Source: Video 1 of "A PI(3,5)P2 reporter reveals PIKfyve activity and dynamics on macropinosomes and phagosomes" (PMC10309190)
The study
The authors look for a live-cell reporter for the signalling lipid PI(3,5)P2, which is made from PI(3)P by the kinase PIKfyve. Their candidate is SnxA, a PX-domain protein from the amoeba Dictyostelium, which they tag with GFP and test in Dictyostelium and in mammalian cell lines.

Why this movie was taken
It is part of testing the probe in mammalian cells. A live human HEK293 cell expresses full-length, human-codon-optimised SnxA fused to GFP (white; labelled SnxA-GFP in the frames), the candidate PI(3,5)P2 reporter. Texas-Red dextran (red, 70 kD, 2.5 mg/ml) was added to the medium just before filming; it marks extracellular fluid and is taken up mainly by macropinocytosis. No inhibitor is mentioned for this movie. Single panel, both channels overlaid, spinning-disc confocal, one image every 60 s; the printed clock runs from 0 to 2880 s (48 min). Scale bar 2 µm.

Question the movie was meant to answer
Where in the cell is the probe found, and how does its distribution relate to the dextran taken up, over time?

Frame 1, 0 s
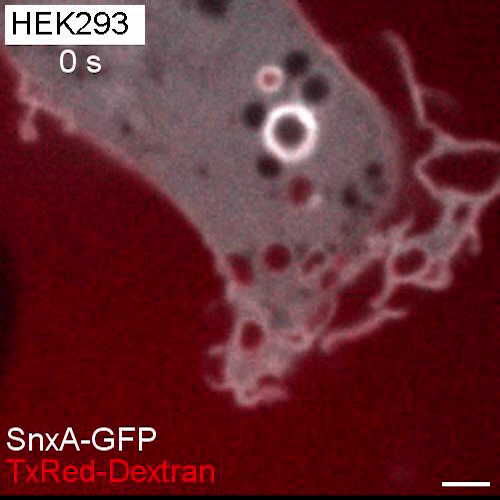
This HEK293 cell drinks by macropinocytosis: actin-driven ruffles fold over and trap medium in large vacuoles. In other cells, new macropinosomes acquire PI(3)P, and PIKfyve then converts some of it to PI(3,5)P2, a lipid that supports maturation, fission and shrinkage. If SnxA-GFP reads PI(3,5)P2, it should be absent from newly closed vacuoles and arrive later. Because dextran was added just before filming, it can separate vacuoles formed since then from older ones.

The cell is already ruffling and drinking. Thin folds and processes at one end enclose pockets of dextran, and several dextran-filled profiles just behind them lack a SnxA rim; some may still be open cups, which a single optical slice cannot exclude. Much of the probe is diffuse in the cytosol, with no strong enrichment at the plasma membrane. It is concentrated on a vacuole about 2 µm across whose lumen holds little dextran, so this vacuole probably formed before the dextran was added. A smaller vacuole nearby has both dextran and a SnxA rim, so some recent cargo has apparently already reached a probe-positive compartment. Neighbouring dextran-poor, dark vacuoles lack the probe, so SnxA does not bind every internal membrane; their identity is unclear.

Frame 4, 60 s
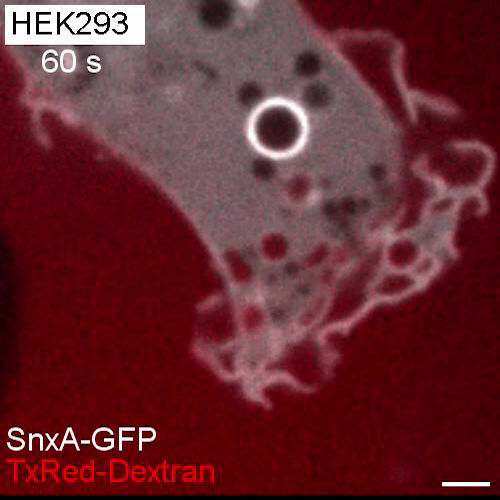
The SnxA-positive compartment keeps its identity: the probe stays strongly on the large vacuole, so its lipid or other ligand is sustained. This vacuole now shows a wider lumen and a sharper rim, its radius at the rim rising from about 0.96 to 1.17 µm, while the small rimmed vacuole holding dextran has gone. Fusion of the two is possible but is not enough: the small vacuole, about 0.43 µm in radius, would bring membrane for a radius of only about 1.05 µm. A slice nearer the large vacuole's equator explains more of the change, and the small one may simply have left the plane.

The recognisable dextran-filled vacuoles behind the ruffles still lack a complete rim, so a minute has not been enough for them to recruit SnxA. One of these, deeper in the cell, keeps a small SnxA-positive spot beside it, possibly a docked vesicle. The ruffles have refolded extensively, and a dextran pocket among them has become rounder, as expected if it is sealing, though closure is unproven.

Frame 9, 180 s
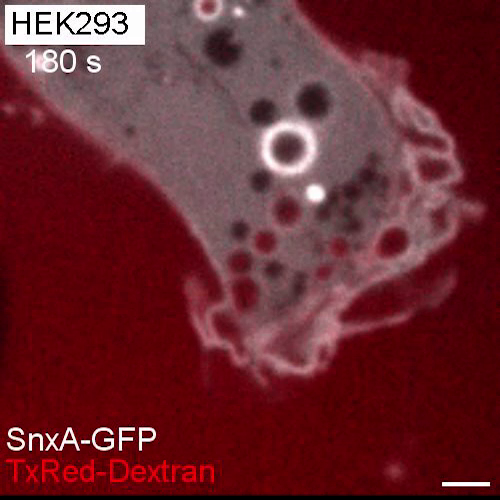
The cell keeps internalising medium, and its youngest dextran vacuoles still lack SnxA. The dextran pocket that rounded up among the ruffles is now surrounded by cytoplasm and has stayed intact, so it is probably a sealed macropinosome; other dextran profiles behind the ruffles are rounder too. None has a probe rim, consistent with the ligand appearing some minutes after closure.

The SnxA spot beside the deeper dextran vacuole has strengthened into a compact, very bright body. That vacuole was cut cleanly at 120 s and had no more than a faint halo, within about a tenth of the cytosol level, and it is still without a real rim. The body may be a vesicle gathering probe and about to deliver membrane, or the cap of a SnxA-positive vacuole rising into focus. At the cell's upper edge, a small vacuole with both dextran and a SnxA rim has come into view; it could be the one lost from view at 60 s.

The large vacuole's rim is thick and blurred again and its lumen narrower. Focal drift is the likely cause, though real shrinkage is possible.

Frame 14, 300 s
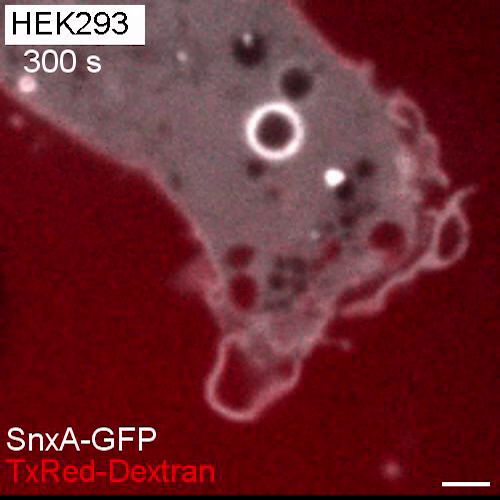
The cell is building a much larger cup at its ruffling end. A thin sheet first arced out into the medium with one end apparently free, and within the next minute its outline met the cell on both sides, encircling a dextran pocket about 3–4 µm across. Actin-driven protrusion probably pushes the sheet out; one optical slice cannot show whether the cup has sealed. A side ruffle has also shortened and looped around a smaller pocket.

The macropinosome that probably sealed by 180 s persists without a SnxA rim, so at least two minutes have passed without visible recruitment. The deeper dextran vacuole disappeared from this plane while the bright SnxA body beside it persisted and then moved off, weakening my idea that the body was docked there for delivery.

The large vacuole's lumen widened, then partly narrowed again, favouring focal drift over real shrinkage. A probe-free dark vacuole pressed against it, then separated, so this contact caused neither fusion nor probe transfer.

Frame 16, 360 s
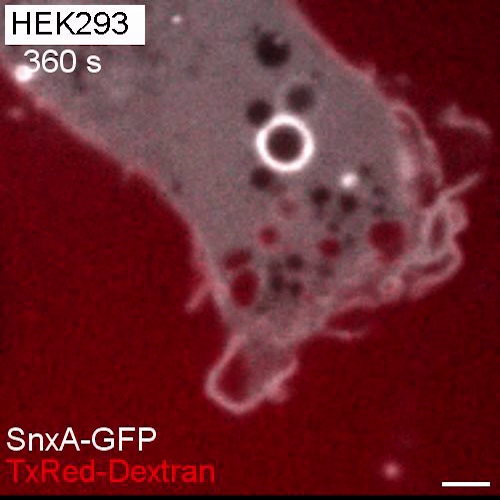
The cell's recent cargo still shows no SnxA recruitment. Two smaller dextran-containing vacuoles, one faint, are visible deep to the ruffles. They lie where the deeper dextran vacuole and a smaller one below it were at 180 s, and the deeper one left a faint dextran trace at 240 and 300 s, so they are probably the same pair coming back into focus rather than new arrivals. Neither has a rim. An elongated dextran profile behind the ruffles has rounded into a compact vacuole. The macropinosome that probably sealed by 180 s is also rimless, at least three minutes on, and its outline now tapers toward the ruffles, so a neck to the outside cannot be excluded.

The large cup has not been internalised as one big macropinosome: its dextran pocket has narrowed while cytoplasm-like signal fills much of the protrusion. It may be partly collapsing, or the slice may cut it differently. The side ruffle's loop has also narrowed amid new folds.

SnxA stays on the large vacuole, although probe-free dark vacuoles now crowd around it, so proximity alone does not spread the probe. The compact SnxA body is dimmer and smaller, possibly leaving focus.

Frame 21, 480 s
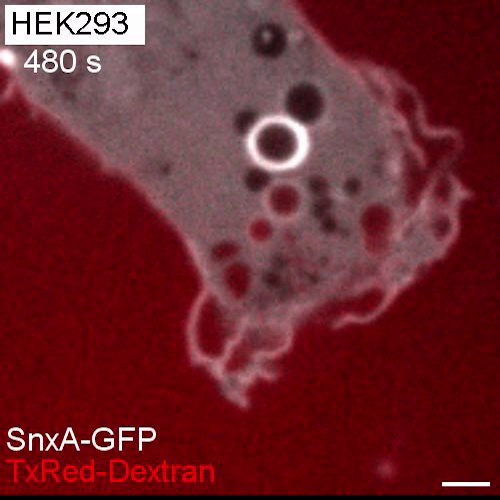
SnxA is starting to appear on recent cargo. The deeper dextran vacuole, in view since 0 s apart from a spell of poor focus between 240 and 420 s, now has a thin rim about 1.2 times the cytosol. At 120 s, when its lumen was cut equally cleanly, the signal around it was within a tenth of the cytosol level, so focus alone does not explain the rim. It is still weak, no stronger than the faint halo that some dark vacuoles show, and far below the large vacuole's rim. Its smaller neighbour remains at cytosol level. If the rim is real, the delay is at least eight minutes from the first view of this dextran-filled vacuole.

A small vacuole with dextran and a bright SnxA rim also passed through this plane beside the uppermost dark vacuole, so some cargo is already in a probe-positive compartment. Within that dark vacuole's outline a small SnxA spot has shifted about from 300 s; it may be inside the lumen or on the face above or below the slice.

The larger dextran vacuoles nearer the ruffles remain rimless, and one has become pear-shaped, perhaps still necked or merging. The compact SnxA body faded away, by defocus or probe loss. Ruffling continues: the large cup has crumpled into folds while a new sheet beside it encloses another dextran pocket.

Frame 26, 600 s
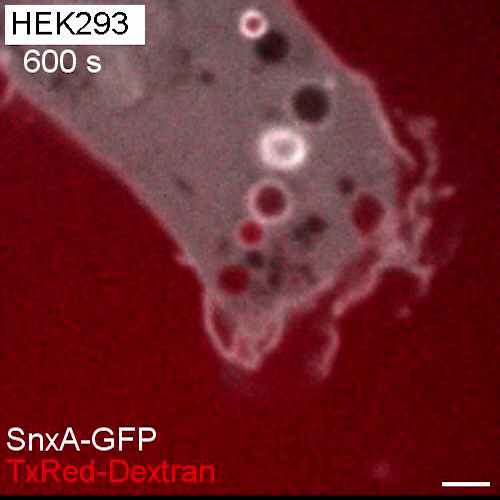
SnxA is now being recruited to recent cargo. The deeper dextran vacuole, whose rim was weak at 480 s, gains a continuous SnxA ring of about 1.4 times the cytosol by 540 s and holds it at 600 s. Better focus is a poor explanation, because the vacuole was seen as cleanly at 120 s with no ring. A gradual, all-round increase fits the ligand being made in the vacuole's own membrane, as PIKfyve would do, with probe binding from the cytosol. Repeated fusion with small SnxA-positive vesicles remains possible.

Its smaller neighbour still has no rim of its own above cytosol, but its dextran has risen from about 0.9 to 1.1–1.2 times the medium. Its cargo is probably being concentrated by fluid loss, apparently before SnxA becomes detectable.

The dextran vacuoles nearer the ruffles stay rimless, consistent with younger age or with some still being open to the medium. The pear-shaped one has become compact without visibly budding, so tubulation has no support. A small dextran vacuole with a bright SnxA rim has entered view against the uppermost dark vacuole, which remains probe-free.

The large SnxA vacuole's lumen now looks small and filled with probe signal, probably because the slice cuts near its cap. Ruffles keep collapsing and refolding.

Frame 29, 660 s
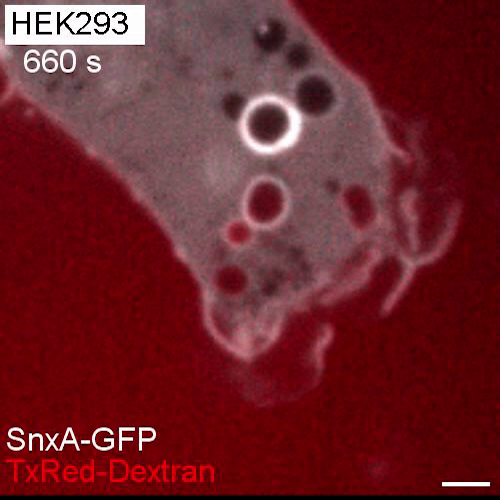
SnxA recruitment to recent cargo is holding: the dextran vacuole deep to the ruffles keeps a continuous SnxA ring, though one no brighter than a minute ago and still far weaker than the large vacuole's. Its profile is slightly larger and oval, and its smaller dextran-filled neighbour is pressed against it. They may be about to fuse, but two separate lumens remain. The dextran vacuoles nearer the ruffles are still rimless.

The large SnxA vacuole again shows a wide, dextran-poor lumen inside a sharp, intense rim, supporting a cap slice at 600 s rather than probe filling its interior. Its rim now thickens into a crescent on one side, perhaps a SnxA-positive vesicle flattened against it or recently merged, or simply tilted membrane. The small rimmed dextran vacuole near the uppermost dark vacuole has left view, but it was several micrometres away, so I cannot link the two. Dark vacuoles crowding the large one remain probe-free.

At the ruffling end, a faint thin sheet now arcs around another pocket of medium, probably a new cup.

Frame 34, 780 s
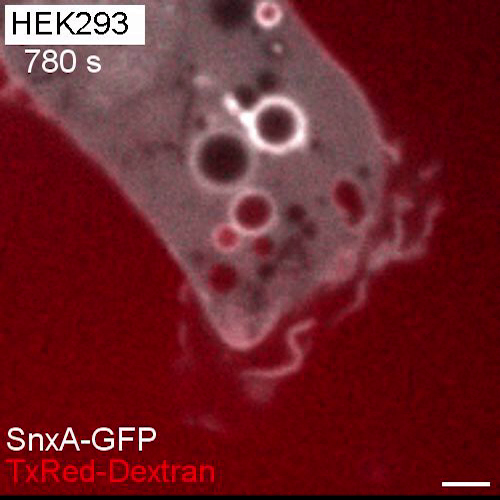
The large SnxA-positive vacuole now bears a short, intense projection about 1.5 µm long, with a thickened base and a bulbous tip. Its rim looked even a minute earlier, so the crescent was transient and the projection is new in this plane. It could be a membrane tubule preparing to pinch off, the kind of fission PIKfyve supports in other cells, or SnxA-rich vesicles or a tubule arriving to fuse or dock. One frame cannot give its direction.

Recruitment to recent cargo spreads: the small dextran vacuole beside the ringed one first rises above cytosol at 720 s and now has a complete SnxA rim of about 1.3 times cytosol, while its larger partner's has strengthened to about 1.6. The two touch but remain separate, so contact has not led to fusion. A third small dextran vacuole beside them and those nearer the ruffles stay rimless.

A large dextran-poor vacuole rising into focus carries a weak SnxA rim, so not all dark vacuoles lack the probe. At the upper edge, a dextran vacuole with a bright rim has entered view.

The faint sheet that arced around medium at 660 s remains an open, wavy ruffle.

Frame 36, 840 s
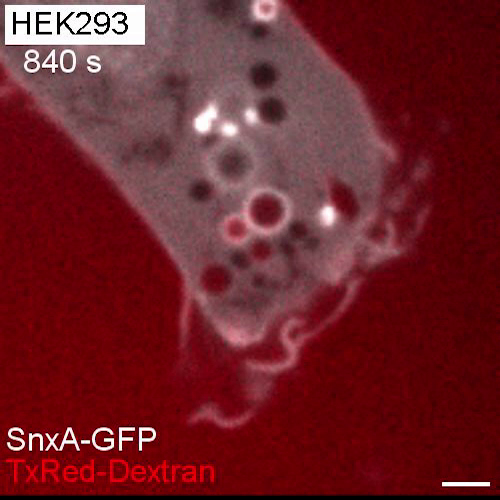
The large SnxA-positive vacuole has probably left the focal plane. Its wide lumen and intense rim are gone within one minute, and the weakly rimmed vacuole beside it is blurred and narrower too, as a local shift in depth would cause. Three compact, very bright SnxA bodies now lie nearby, the largest close to where the projection's tip had pointed. They may include that projected membrane, detached or merely cut in another plane. Break-up of the vacuole by PIKfyve-supported fission would also give small probe-rich bodies, but no pinching was caught and no intermediate was seen.

Another bright SnxA body now abuts the oval dextran vacuole near the ruffles, the macropinosome that probably sealed by 180 s. It has become angular but remains rimless about 11 minutes on. The body may be a vesicle docking to deliver membrane, though its origin is unknown and an earlier docked-looking body simply moved off.

The two deeper dextran vacuoles keep their SnxA rims and separate lumens, so recruitment there is sustained. Ruffling continues, with a new sheet extending into the medium.

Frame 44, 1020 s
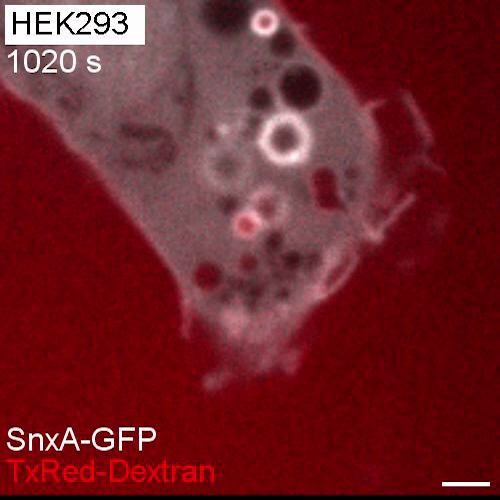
The cell's large SnxA compartment is intact: a vacuole of similar size, with an intense rim and dextran-poor lumen, lies beside the dark vacuoles close to where the large one was last seen. It appeared within a minute, preceded only by a faint haze there, as expected of a vacuole moving into focus; a different vacuole is possible. Tubule fission could have shed some membrane meanwhile, but most of the compact SnxA bodies have left view.

The body that abutted the oval dextran vacuole had moved away toward the paired dextran vacuoles by 900–960 s, leaving no visible probe behind. That oval vacuole, now elongated, is probably the macropinosome sealed by 180 s, and about 14 minutes later it still has no rim. It may lack the lipid, or still connect to the medium out of plane.

SnxA keeps building slowly on the smaller of the paired dextran vacuoles, now about 1.5 times cytosol, while its dextran stays near the concentration of the medium. Its partner looks smaller but blurred, so shrinkage is unproven. The dark vacuoles touching the large SnxA vacuole remain rimless.

The long sheet has collapsed, while other ruffles now border fresh pockets of medium.

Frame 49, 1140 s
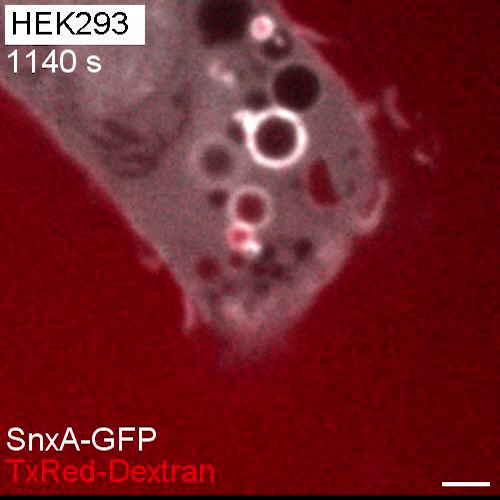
The large SnxA-positive vacuole carries probe-rich membrane on one side. By 1080 s an intense SnxA body sat against its rim, on the same side as the 780 s projection, and a minute later it appears as a tapered remnant beside a wider lumen. Absorption by fusion would explain this order. However, the vacuole's rim radius, about 1.13 µm, only returns to its size before 840 s, and the lumen is darker, so a slice nearer the equator explains the widening. Delivery, a resident tubule and a docked vesicle all remain possible.

A compact SnxA body lying free near the paired dextran vacuoles at 1080 s now abuts the smaller one. It may be the body that touched the rimless macropinosome at 840 s and then moved this way. Vesicle fusion could therefore add to lipid made in place, though earlier contacts came to nothing. The larger partner again has a wide lumen and complete rim, so its apparent shrinkage at 1020 s was defocus.

The elongated dextran vacuole near the ruffles still lacks SnxA. A side ruffle has curled around fresh medium as other projections recede.

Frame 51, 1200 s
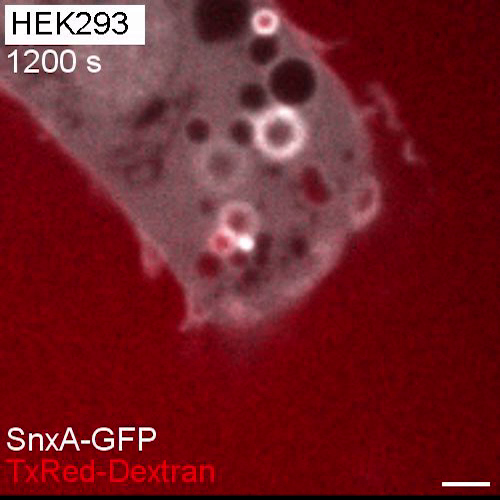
The contact between the SnxA body and the paired dextran vacuoles has lasted another minute without visible delivery. The body is still separate, more compact and at least as bright, and it now sits in the notch beside both partners. It is probably docked or held there, but shared confinement would look the same. Both partners keep their SnxA rims.

The tapered remnant on the large SnxA vacuole is almost invisible. This vacuole, its weakly rimmed neighbour and the larger dextran partner all show blurred rims and narrower lumens together, so a shift in focus is likelier than absorption of the remnant or simultaneous shrinkage.

The curled side ruffle has rounded into a loop around medium against the cell edge, a probable macropinocytic cup nearing closure. The elongated dextran vacuole is now faintly two-lobed and still rimless, about 17 minutes after it probably sealed, whereas the upper dextran vacuole shows a sharp SnxA ring. Cargo-bearing compartments therefore differ in membrane identity by more than time since uptake.

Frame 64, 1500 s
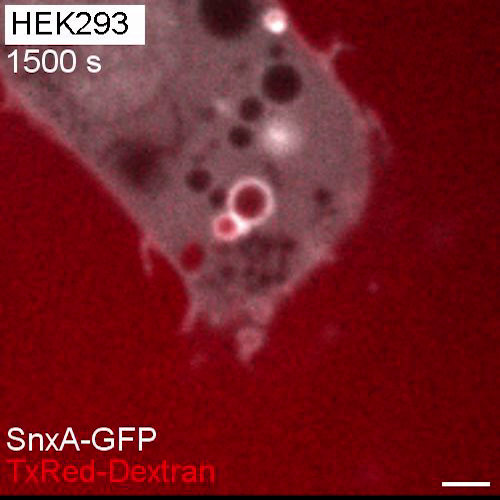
SnxA on the larger of the paired dextran vacuoles rises to about twice the cytosol. Its rim was about 1.7 times cytosol at 1140–1200 s, 2.0 at 1260 s and 2.1 from 1380 s. The rise coincides with the body held in the notch merging with its rim outline by 1260 s, then flattening over several minutes into a wedge between the partners. Fusion would explain both and could supplement lipid made in place, but a docked vesicle spreading or partly leaving the plane would look similar, and local synthesis could raise the rim alone. The two lumens remain separate.

The large SnxA vacuole again shows a side projection at 1260 s, in its former place, and an even rim by 1380 s; the lumen blurs over the same minutes, so defocus fits as well as absorption or detachment. Its collapse to a haze at 1500 s is probably defocus, not fission. A bright, rod-shaped SnxA body passed nearby, its origin unknown.

The macropinosome that probably sealed by 180 s shrank out of view by 1380 s without ever gaining a visible rim. Another dextran vacuole near the cell edge, followed since 180 s, is also still rimless after 22 minutes, so recruitment is selective and not set by age alone. The probable cup narrowed and vanished without leaving a visible macropinosome, and the ruffling end has narrowed.

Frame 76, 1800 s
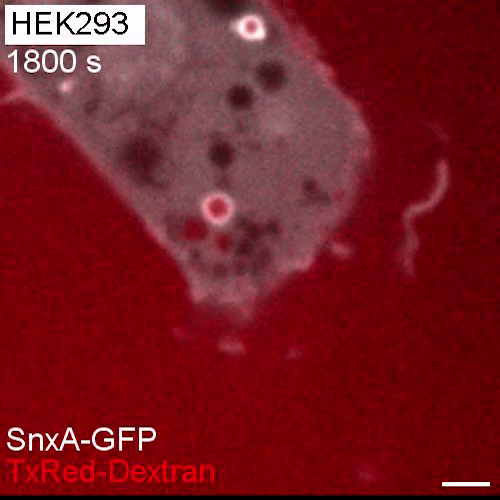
The paired dextran vacuoles have not fused. The larger one vanished between 1620 and 1680 s, leaving only a haze beside its partner, so it probably left the focal plane. The survivor is too small to hold both volumes, and its dense dextran and bright SnxA rim match the smaller partner. That rim has stayed continuous, so the lipid or other ligand persists on this recent cargo. A short SnxA-positive projection appeared on it at 1740 s and was gone a minute later; a tubule shedding membrane or a vesicle touching briefly would both fit.

The large SnxA vacuole faded, reappeared as a bright haze at 1740 s and faded again, supporting defocus rather than fission. The upper dextran vacuole now shows a clear lumen and an uneven, intense rim, perhaps with SnxA-positive vesicles attached.

Dextran vacuoles newly visible near the ruffling end remain rimless, so recruitment is still selective. That end has become blunter, while a thin curved process in the medium may belong to a sheet mostly outside this plane.

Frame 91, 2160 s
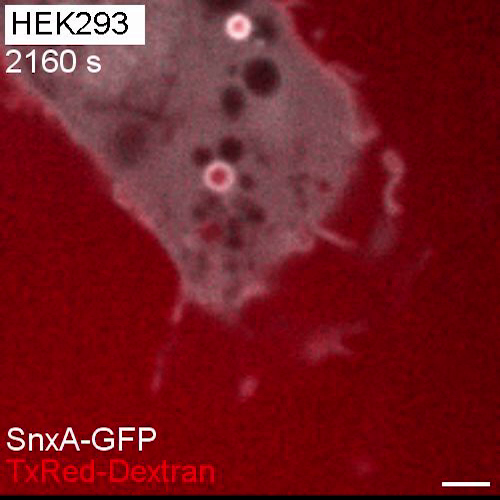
Recent cargo is keeping its SnxA-positive identity while moving deeper into the cell. The surviving dextran vacuole shows a continuous rim throughout and, mostly after 1920 s, moves just over 1 µm away from the ruffling end, perhaps by microtubule transport. If it is the vacuole first clearly rimmed at 780 s, its ligand has been maintained for about 23 minutes, probably by ongoing PI(3,5)P2 synthesis. It now touches dark vacuoles that stay probe-free. Its lumen looks slightly narrower inside a thicker rim, but small focus changes prevent calling this shrinkage.

Bright SnxA projections on the upper dextran vacuole come and go, and its rim is now even; transient contacts, fusion or shedding would all fit. A small, dextran-poor SnxA ring near the ruffling end was visible only at 2040 s. Beside that end, a dextran vacuole remains rimless.

Large cups are absent from this plane; thin processes predominate, suggesting less macropinocytosis here, although sheets may lie outside the slice.

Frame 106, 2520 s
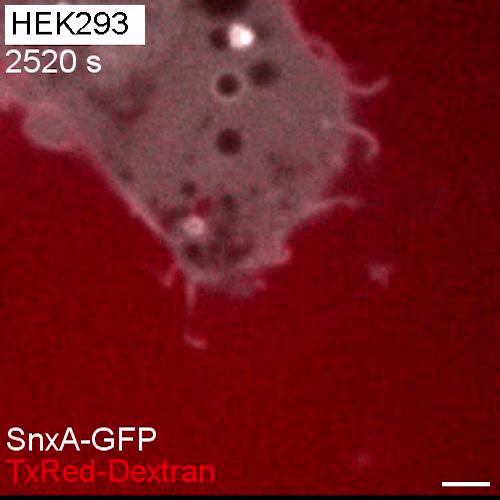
SnxA-positive and SnxA-negative cargo compartments lie side by side without exchanging visible probe. Near the ruffling end, a small SnxA ring with little dextran has sat against a rimless dextran vacuole from 2220 s, fading only at 2280 s, so about five minutes of contact have produced no transfer.

The surviving dextran vacuole became a haze by 2280 s, faintly resolved as a ring at 2400 s, then vanished; it probably left the focal plane.

One of the dark, dextran-poor vacuoles below the upper dextran vacuole, rimless through 2400 s and only partly outlined at 2460 s, now has a thin, even SnxA ring about 1.3 times the cytosol, while a dark vacuole deeper in the cell has none. New ligand in its membrane is possible. However, its profile looked smaller at 2460 s and lay about half a micrometre away, so a change of focus or another vacuole entering the plane is as likely.

On the upper dextran vacuole, a bright SnxA body persisted on one side from 2340 s, and the lumen is now obscured. Docking, fusion or a cap slice would fit. Thin processes still dominate the ruffling end.

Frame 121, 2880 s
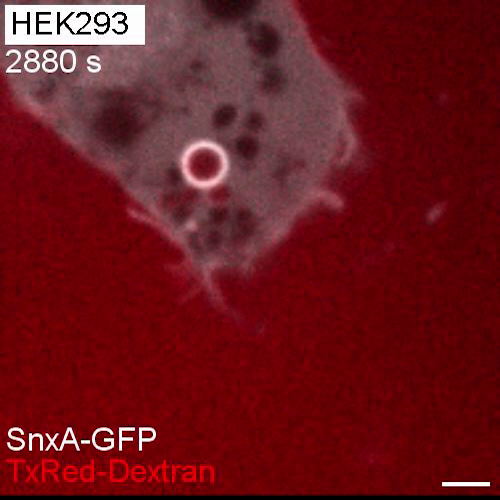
A mature, cargo-bearing compartment has probably moved into the focal plane. A SnxA haze deep to the rimless dextran vacuoles persisted from 2640 to 2760 s, resolved into a thick ring by 2820 s, and is now a sharp rim about 1.7 µm across and 2.7 times the cytosol, around a dextran-containing lumen. Cap-to-equator sectioning explains this sequence better than growth or new recruitment. Its size and dextran level match the larger of the paired vacuoles, out of view since 1680 s. The large SnxA vacuole was wider and nearly free of dextran, so it fits less well. The link is unproven because no vacuole was followed across the gap, but if it holds, the ligand has persisted there for about 40 minutes.

Two dextran vacuoles lie directly beneath it without rims, so SnxA still separates cargo compartments by membrane identity rather than by dextran content or proximity. The small SnxA ring beside them was still close to rimless dextran at 2760 s without visible transfer, then shrank to a spot, through defocus or probe loss.

The ring on the dark vacuole faded steadily from 2520 s and was indistinguishable from cytosol by 2760 s; brief binding or focus would fit. Only short processes remain at the ruffling end, with no large cups in this plane.

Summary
This HEK293 cell folds actin-driven ruffles around medium, and some dextran-filled macropinosomes later recruit SnxA-GFP from the cytosol. At 0 s the probe already coated a large, dextran-poor vacuole, probably formed before dextran was added, while most dextran vacuoles behind the ruffles were rimless. A deeper dextran vacuole, present but rimless from 0 s, gained a weak rim at 480 s; its rim was about 1.4 times the cytosol by 540 s, 1.6 by 780 s and 2.1 by 1380 s. Its smaller neighbour first showed SnxA at 720 s and was fully ringed by 780 s, after its dextran had become slightly concentrated. This fits ligand appearing minutes after uptake, as expected if PIKfyve makes PI(3,5)P2 there. The pair touched for minutes without their lumens merging, and a SnxA-rich body flattened between them by 1500 s. Other dextran vacuoles never changed: a macropinosome that probably sealed by 180 s stayed rimless until it left view after 1260 s, and another from 180 to 1560 s. Several apparent fission, fusion and shrinkage events were probably focus changes. Large cups were absent from this plane by 2160 s, and at 2880 s a strongly rimmed dextran vacuole lay beside rimless ones.

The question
The movie answers this partly. SnxA-GFP is cytosolic and concentrates on selected internal vacuoles and compact bodies, with no comparable enrichment on the plasma membrane, ruffles or most dark vacuoles. The best evidence for later arrival is the larger paired vacuole, cut equally cleanly at 120 s without a rim and at 540 s with one. It was followed with a poorly focused gap at 240–420 s, so its delay is at least about eight minutes from first view; its closure was not seen. Dextran and probe overlap incompletely, and age alone does not predict the rim. Without inhibition or lipid controls, this movie cannot show that the ligand is PI(3,5)P2. Other evidence supports it: in a companion Dictyostelium movie SnxA coats phagosomes in wild-type but not PIKfyve-null cells, and in HEK293A cells apilimod removes SnxA from endolysosomes (PMC12667876).

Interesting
1. Recruitment is selective among dextran vacuoles, some staying rimless for about 18–23 minutes. They may lack the kinase or its substrate, or still connect to the medium. In HEK293A cells only a small subset of PI(3)P-positive vesicles switched to SnxA, over about four minutes (PMC12667876). I am confident of the difference, not of its cause. A PI(3)P probe alongside SnxA, and washing out or quenching surface-connected dextran, would separate these.

2. SnxA-rich bodies repeatedly abutted vacuoles. One, possibly the body that had touched a rimless macropinosome at 840 s, settled between the paired vacuoles and merged with their outline as the larger one's rim rose from about 1.7 to 2.1 times cytosol. Fusion may add PI(3,5)P2-bearing membrane alongside local synthesis; in Dictyostelium, PI(3,5)P2-positive macropinosomes dock and fuse with phagosomes (PMC13143211). Confidence is low to moderate. Fast volumetric imaging, photoactivating SnxA on single bodies and blocking fusion would test it.

3. Dark vacuoles touched SnxA-positive vacuoles without keeping the probe; one had a brief ring at 2520 s that faded by 2760 s. They may be distinct organelles, or endosomes whose lipid is low or transient. Rab5, Rab7, LAMP1, PI(3)P and lipid-droplet markers would help.

4. Ruffling and cup formation apparently declined after about 1200 s. Adding concentrated dextran may have briefly stimulated ruffling, or light may have suppressed it. Confidence is moderate for this plane and low for cause. Volumetric imaging with pre-addition recording, medium-only addition and lower light doses would separate these.

